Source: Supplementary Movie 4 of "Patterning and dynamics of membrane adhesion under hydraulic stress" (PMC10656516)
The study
The authors use a cell-free model of cell-cell adhesion, giant lipid vesicles bound to a supported lipid bilayer on glass or to each other through mobile biotin-NeutrAvidin bonds. They apply hyper-osmotic shocks, image the adhesion zone, and compare it with theory and simulations while varying shock strength and the type and density of bonds.

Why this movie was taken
It tests the type of bond. Here biotin is carried on double-stranded DNA spacers (about 11.8 nm) anchored in the membrane by two cholesterols, so the membranes are held further apart than with the default bonds. DNA linker density is 6 mol% (nominal); the shock is 100 mM. One vesicle on a supported bilayer is seen in epifluorescence, focused on the adhesion zone (the large disc). Red: membrane lipid (rhodamine); green: NeutrAvidin (DyLight 488), marking the bonds; overlap looks yellow-orange. Single panel. The printed clock (min:s) runs from 00:01 to 19:29, with a new image about every 3 s; when the shock falls on this clock is not stated. Scale bar 20 µm.

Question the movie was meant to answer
After a hyper-osmotic shock, what happens over time to the adhesion zone, its size, and the distribution of membrane and bonds within it, when the linkers are long DNA spacers?

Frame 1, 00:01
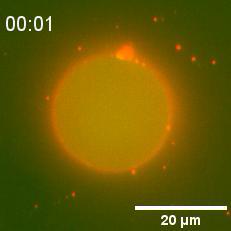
A giant vesicle is held to a supported lipid bilayer by mobile NeutrAvidin bridges, each gripping biotins on cholesterol-anchored DNA spacers in the two membranes. Because the linkers can diffuse in the membranes, they gather where the membranes meet. Binding pulls the vesicle flat into a patch, and membrane tension opposes that spreading, much as cadherin bonds compete with cortical tension in cells. A hyper-osmotic shock will draw water out through the vesicle membrane, leaving excess membrane for its reduced volume. The question is whether that excess spreads the patch, or whether outflowing water gets trapped in the cleft and separates the membranes between bonds. The long DNA spacers leave a wider cleft, which should probably let water drain more easily.

For now the adhesion looks relaxed and complete. The patch is a nearly circular disc about 25 µm across, and both lipid and NeutrAvidin are even throughout it, with no blisters or bond-poor pockets resolved. NeutrAvidin is stronger here than on the surrounding bilayer, consistent with bond enrichment. The lipid-rich rim and halo are probably the vesicle wall curving up out of focus, not extra bonds. A small lipid-rich body at the edge may be an attached vesicle or a bud. Either the shock has not yet arrived, or it has not yet had a visible effect.

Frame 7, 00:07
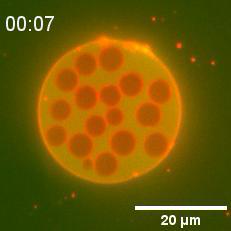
The osmotic response is now under way. Water leaving the vesicle gives it spare membrane, so lower tension lets the patch spread, from about 26 to 31 µm across (over 40% more footprint). Water crossing the adhered membrane probably enters the cleft faster than it can drain sideways, and the pressure lifts the membrane into blisters. About 17 separate round pockets appear within one 2 s step, then grow more slowly to around 5 µm. They take up about a third of the patch, so the area still bonded is hardly larger than before: the early spreading gains footprint rather than adhesion.

NeutrAvidin drops sharply inside the pockets while lipid persists, so the membrane has separated there but is not torn. Mobile bonds may have been swept or peeled into the surrounding, still-adhered network, but NeutrAvidin does not brighten there, so the movie does not show that they accumulate. The lipid-rich outlines are probably steep blister walls. Two neighbours near the patch edge give way to one pocket between them, suggesting fusion, and the smallest pocket is shrinking. The lipid body at the rim has spread along it, perhaps feeding the expansion.

The wide DNA-spaced cleft clearly does not drain fast enough to prevent blistering, which limits my earlier expectation.

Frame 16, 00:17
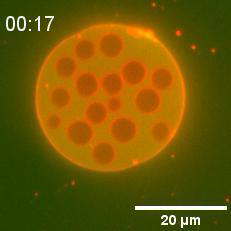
The vesicle has passed from making blisters to resorbing them, and readhesion is now outpacing water entry in some places. No new pocket appears. The smallest one is gone within about 2 s; it may have drained, but its larger neighbour shifts slightly toward the site, so fusion is also possible. Two pockets near the patch edge shrink steadily, one from about 4.3 to 2.8 µm and the other from about 5 to 4 µm, while larger interior pockets barely change.

Edge pockets probably empty first because their water has a shorter path through the cleft to the outside. Size seems to matter too: a small central pocket also shrinks, as expected if tighter curvature raises its pressure. Since the large pockets do not clearly grow, net drainage fits better than pure transfer between pockets. NeutrAvidin fills the vacated areas, so bonds are re-forming there, and the bonded area now rises faster than the footprint.

The patch spreads much more slowly, to about 32.5 µm, and a lipid-rich bump on its rim flattens, perhaps absorbed by the advancing edge.

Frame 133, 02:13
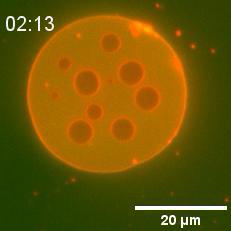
The vesicle is coarsening its blisters while steadily readhering. Of about 16 pockets, eight clear ones and two faint remnants survive. The losses start with the smallest and most peripheral, each shrinking in place with no visible merging, so drainage through the cleft fits better than fusion. The larger interior pockets last longest.

Water is probably also moving between pockets. A central one about 4 µm wide dwindles almost to nothing. The two large neighbours flanking it narrow slightly at first, then widen again as it collapses after about 01:07, one from about 4.8 to 5.1 µm and the other by less, while the large pockets farther away only narrow. This resembles Ostwald ripening, in which higher pressure in the smaller pocket drives water into larger ones, but the gain is close to what the image can resolve. Total blister area meanwhile falls by more than half, so net drainage dominates.

The patch creeps to about 34.5 µm, slowing as it goes, and NeutrAvidin refills every vacated site, so the bonded area grows by roughly 40%. Its signal weakens relative to lipid across the adhered area and much more than on the bilayer outside, so a limited pool of bonds spread over more contact is likelier than bleaching alone.

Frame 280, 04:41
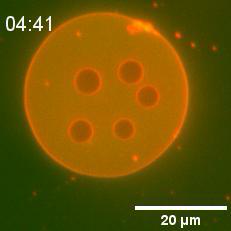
The vesicle keeps emptying its blisters, now much more slowly, and five interior pockets remain. The faint remnants close first, followed by the small peripheral pocket, the small central one and finally the pocket nearest the patch edge, which takes about two minutes to shrink from roughly 4 µm. This last pocket shifts outward by about 2 µm, its inner side closing most, so bonds seem to re-zip there mainly from the patch interior.

Among the survivors, the largest simply holds its size, near 5.2 µm, its near-equal neighbour narrows only slightly, and the two smallest shrink by about 0.65 µm. This size-ranked outcome is what pressure set by curvature predicts, and a little water may still be reaching the largest pocket and offsetting its losses, but none clearly grows. Total blister footprint falls by roughly 30%, so most water probably drains out through the cleft. The central pocket vanishes without enlarging the blister beside it, arguing against fusion.

NeutrAvidin evenly refills the healed sites. The patch reaches about 35.8 µm, and a lipid-rich spot once on its rim now lies inside, showing new contact forming beyond it.

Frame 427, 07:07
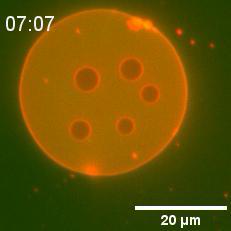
The vesicle is now emptying all of its blisters. The five interior pockets survive, but even the largest loses ground, holding near 5.1 µm at first and then narrowing to about 4.8 µm, while the two smallest shrink by about 0.6 to 0.7 µm, to roughly 3.5 µm. Smaller pockets still lose the larger share of their area, consistent with their higher pressure. With no pocket gaining, ripening is not the visible outcome: water draining through the DNA-spaced cleft outweighs any transfer between pockets. The osmotic imbalance has probably largely dissipated, leaving little new water entering.

NeutrAvidin fills each retreating margin, so bonds keep re-zipping there. The two smallest pockets shift slightly outward, their inner sides closing more, which again suggests re-zipping led from the patch interior.

The patch creeps to about 36.4 µm, mostly along one flank. Blurred lipid-rich bodies appear briefly at separate rim sites; they may be mobile buds or tubes holding excess membrane.

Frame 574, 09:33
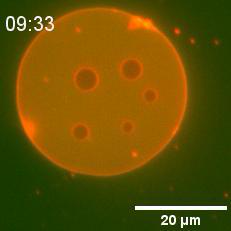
The vesicle keeps emptying its blisters, and the smaller ones are now closing quickly. All five survive, but the largest narrows only from about 4.9 to 4.6 µm across its bond-poor interior, while the smallest falls from about 3.5 to 2 µm. The three smaller pockets lose more area outright than the two large ones, as expected if tighter curvature raises their pressure. They also lie nearer the patch edge than the largest, so a shorter drainage path could contribute. Some water may still pass to the large pockets and slow their decline, but none grows and total blister area drops by about a third, so net drainage continues.

NeutrAvidin fills the closing margins, and the two lower pockets again shift slightly outward, supporting re-zipping led from the patch interior.

The patch creeps to nearly 37 µm, mostly along one flank. One lipid-rich rim body disappears early and another emerges later on that flank, perhaps the same bud or tube moving around the vesicle.

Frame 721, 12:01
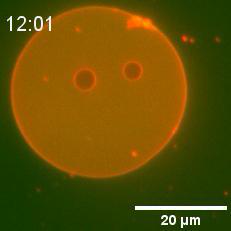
The vesicle closes its three smaller blisters completely, leaving only the two largest. They go in order of size. The smallest is gone by about 10:35, the next by about 11:01 and the last by about 11:55, each dwindling with no merging. The survivors narrow by roughly 0.3 to 0.4 µm each, to about 4.2 and 3.7 µm, so water from the collapsing pockets is not visibly enlarging them. Net drainage through the cleft still dominates, with tighter curvature probably emptying small pockets first.

NeutrAvidin is as even over the healed sites as elsewhere, so mobile bonds have repopulated them. One tiny, faint lipid spot near the last site may be trapped membrane.

The lower pockets again drift outward while closing, but the second-largest does not, so re-zipping from the interior is not a general rule.

The patch reaches nearly 38 µm, mainly along the same flank. The lipid-rich body there vanishes within about 26 s as the flattened rim rounds out; it may have supplied membrane, or simply moved away.

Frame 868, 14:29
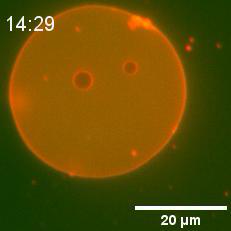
The vesicle keeps emptying its last two blisters, while its outward spreading has almost stopped. The smaller pocket, rim included, narrows steadily from about 4.2 to 3.2 µm, and the larger only from about 4.8 to 4.3 µm. The smaller again loses more area outright, as expected if tighter curvature raises its pressure, but its larger neighbour gains nothing visible, so net drainage through the cleft still dominates.

Each pocket closes mostly from one side while the opposite margin stays nearly fixed, so re-zipping is uneven. The side differs between the pockets and does not consistently face the patch interior, further weakening my earlier interior-led idea; local pinning of the margin is possible.

NeutrAvidin fills the vacated margins and stays even elsewhere. The patch holds near 38 µm, suggesting that adhesion and membrane tension are close to balance.

A blurred lipid-rich body flickers at several sites along one flank, fitting mobile, out-of-focus buds or tubes storing spare membrane rather than new adhesion.

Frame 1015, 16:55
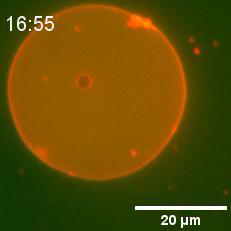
The vesicle closes its second-largest blister, leaving one pocket in an otherwise continuous adhesion. The smaller pocket narrows from about 3.2 to 2.4 µm by 15:41, then is gone by 16:05. That quickening finish fits higher pressure in a tighter pocket, though the last remnant may simply be too small to resolve. The survivor keeps narrowing, from about 4.4 to 3.8 µm including its rim, with no visible swelling as its neighbour empties, so net drainage through the cleft still outweighs any transfer.

The survivor closes mainly on the side facing the nearer patch edge while its inner margin barely moves, the opposite of interior-led re-zipping; local pinning remains a guess.

NeutrAvidin is even over the healed site, so mobile bonds have refilled it. The patch gains only about 0.2 to 0.3 µm, to about 38.4 µm, shared between two adjoining flanks relative to steady lipid spots inside it, so spreading has slowed rather than stopped.

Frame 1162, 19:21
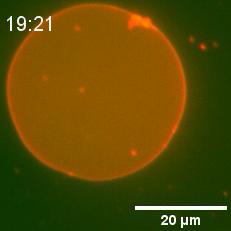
The vesicle closes its last blister, making the adhesion continuous again. The pocket narrows from about 3.7 to 2.3 µm by 18:33, including its rim, and its bond-poor interior is gone by 18:53. Closure speeds up as the pocket shrinks, fitting rising pressure in a tighter pocket; with no other blister left to receive its water, drainage through the cleft is the likeliest exit.

A small lipid-rich spot remains where the inner margin had been, so re-zipping came mainly from the outer side. The spot also carries NeutrAvidin, which argues against an unresolved blister remnant, since blisters are bond-poor. It is probably excess membrane stranded with its bonds as a bud or fold, or a particle that pinned the margin. Its lipid dims by 19:21 while its NeutrAvidin stays, perhaps as spare lipid is reabsorbed.

NeutrAvidin evenly covers the rest of the healed site. The patch gains only about 0.3 µm, to nearly 39 µm, while lipid-rich bodies still come and go at its rim. Even with long DNA spacers, blistering was therefore transient: the vesicle kept its much larger contact, a little over twice the starting area, and its bonds redistributed uniformly.

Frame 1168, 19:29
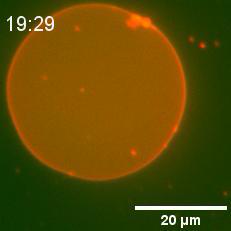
The vesicle holds its healed, spread adhesion with no visible change over these 8 s. The patch stays close to 39 µm across, NeutrAvidin remains even throughout it, and no pocket reopens, so water entering the cleft no longer builds enough pressure to separate the membranes. At the recent creep of about 0.3 µm in over two minutes, any further spreading would be too small to see here, so this does not prove that adhesion and tension have fully balanced.

The small spots inside the patch keep their places. The older ones were on the bilayer, outside or just at the patch edge, at 00:01, so they are probably particles fixed there that the advancing contact has covered; only the newest, at the last blister's margin, is a candidate for membrane stranded by closure. The lipid-rich body at the rim also holds its two-lobed outline, with no more than slight flicker. It probably stores membrane that the shrunken vesicle has not absorbed into its contact, but nothing here reports how taut the rest of the membrane is.

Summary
A giant vesicle adheres to a supported bilayer through mobile NeutrAvidin bridges on DNA spacers. Osmotic water loss leaves it with spare membrane, so tension falls and adhesion can spread the contact. Water entering the cleft probably arrives faster than it can drain, and its pressure separates the membranes between bonds.

At 00:01 the patch was uniform and about 26 µm across. By 00:07 it had reached about 31 µm, but about 17 bond-poor blisters filled a third of it, so the bonded area had hardly grown. From 00:09 the vesicle resorbed them, smallest and most peripheral first. About eight clear ones remained at 02:13, five at 04:41, two by 12:01 and one by 16:05. The last lost its bond-poor interior by 18:53. The largest blister widened slightly between about 01:07 and 03:21, suggesting some water transfer, but net drainage dominated throughout. NeutrAvidin refilled each healed site. The patch kept creeping, to about 34.5 µm at 02:13 and nearly 39 µm at 19:29, or roughly 2.2 to 2.3 times its first area.

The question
With long DNA spacers, the adhesion zone spreads quickly, then slowly, and keeps its enlarged area. Membrane and bonds separate only temporarily: NeutrAvidin is depleted inside blisters while lipid persists (02:13), and the blisters shrink (09:33, 14:29) until both signals are nearly uniform again (19:29).

The movie answers this clearly for the outcome in this vesicle, but only partly for timing and mechanism. The shock time is not given, and drainage and pressure are inferred. In the paper's Movie 1, a vesicle with default bonds under the same shock makes dozens of smaller blisters, mostly in its outer zone, and many persist at two minutes. That fits easier drainage in the wider cleft, but bond density and anchoring differ too, so spacer length is not isolated. NeutrAvidin also weakens over time. In the first two minutes it falls much more in the patch than on the bilayer outside, which suggests dilution over more contact; later the bilayer dims too, so bleaching probably contributes and bond density cannot be compared across the whole movie.

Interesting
1. The patch spreads unevenly after 02:13. Measured against steady lipid spots inside it, one flank stays put while the opposite flank advances about 4 µm. Surface defects or the lipid-rich rim body may pin the edge. I am confident of the asymmetry, not of the cause. Test: map bilayer defects beforehand and repeat on cleaner or patterned bilayers.

2. Blisters may switch from exchanging water to draining together. The largest widens from about 4.8 to 5.2 µm between 01:07 and 03:21, as a smaller neighbour collapses, then holds until about 04:41, after which all shrink. This could mark the end of osmotic inflow. Confidence is low to moderate: the gain is close to the resolution, and most other large blisters only narrow. Test: measure blister heights by interference microscopy, and reverse the shock midway.

3. The last blister leaves a spot at its former margin, rich in both lipid and NeutrAvidin and still present at 19:29. Older internal spots match bilayer particles outside or at the patch edge at 00:01 that the edge overran. This one may be stranded, still-bonded membrane or a particle that pinned the margin; an unresolved blister would be bond-poor. Confidence is low. Test: label the two membranes differently.

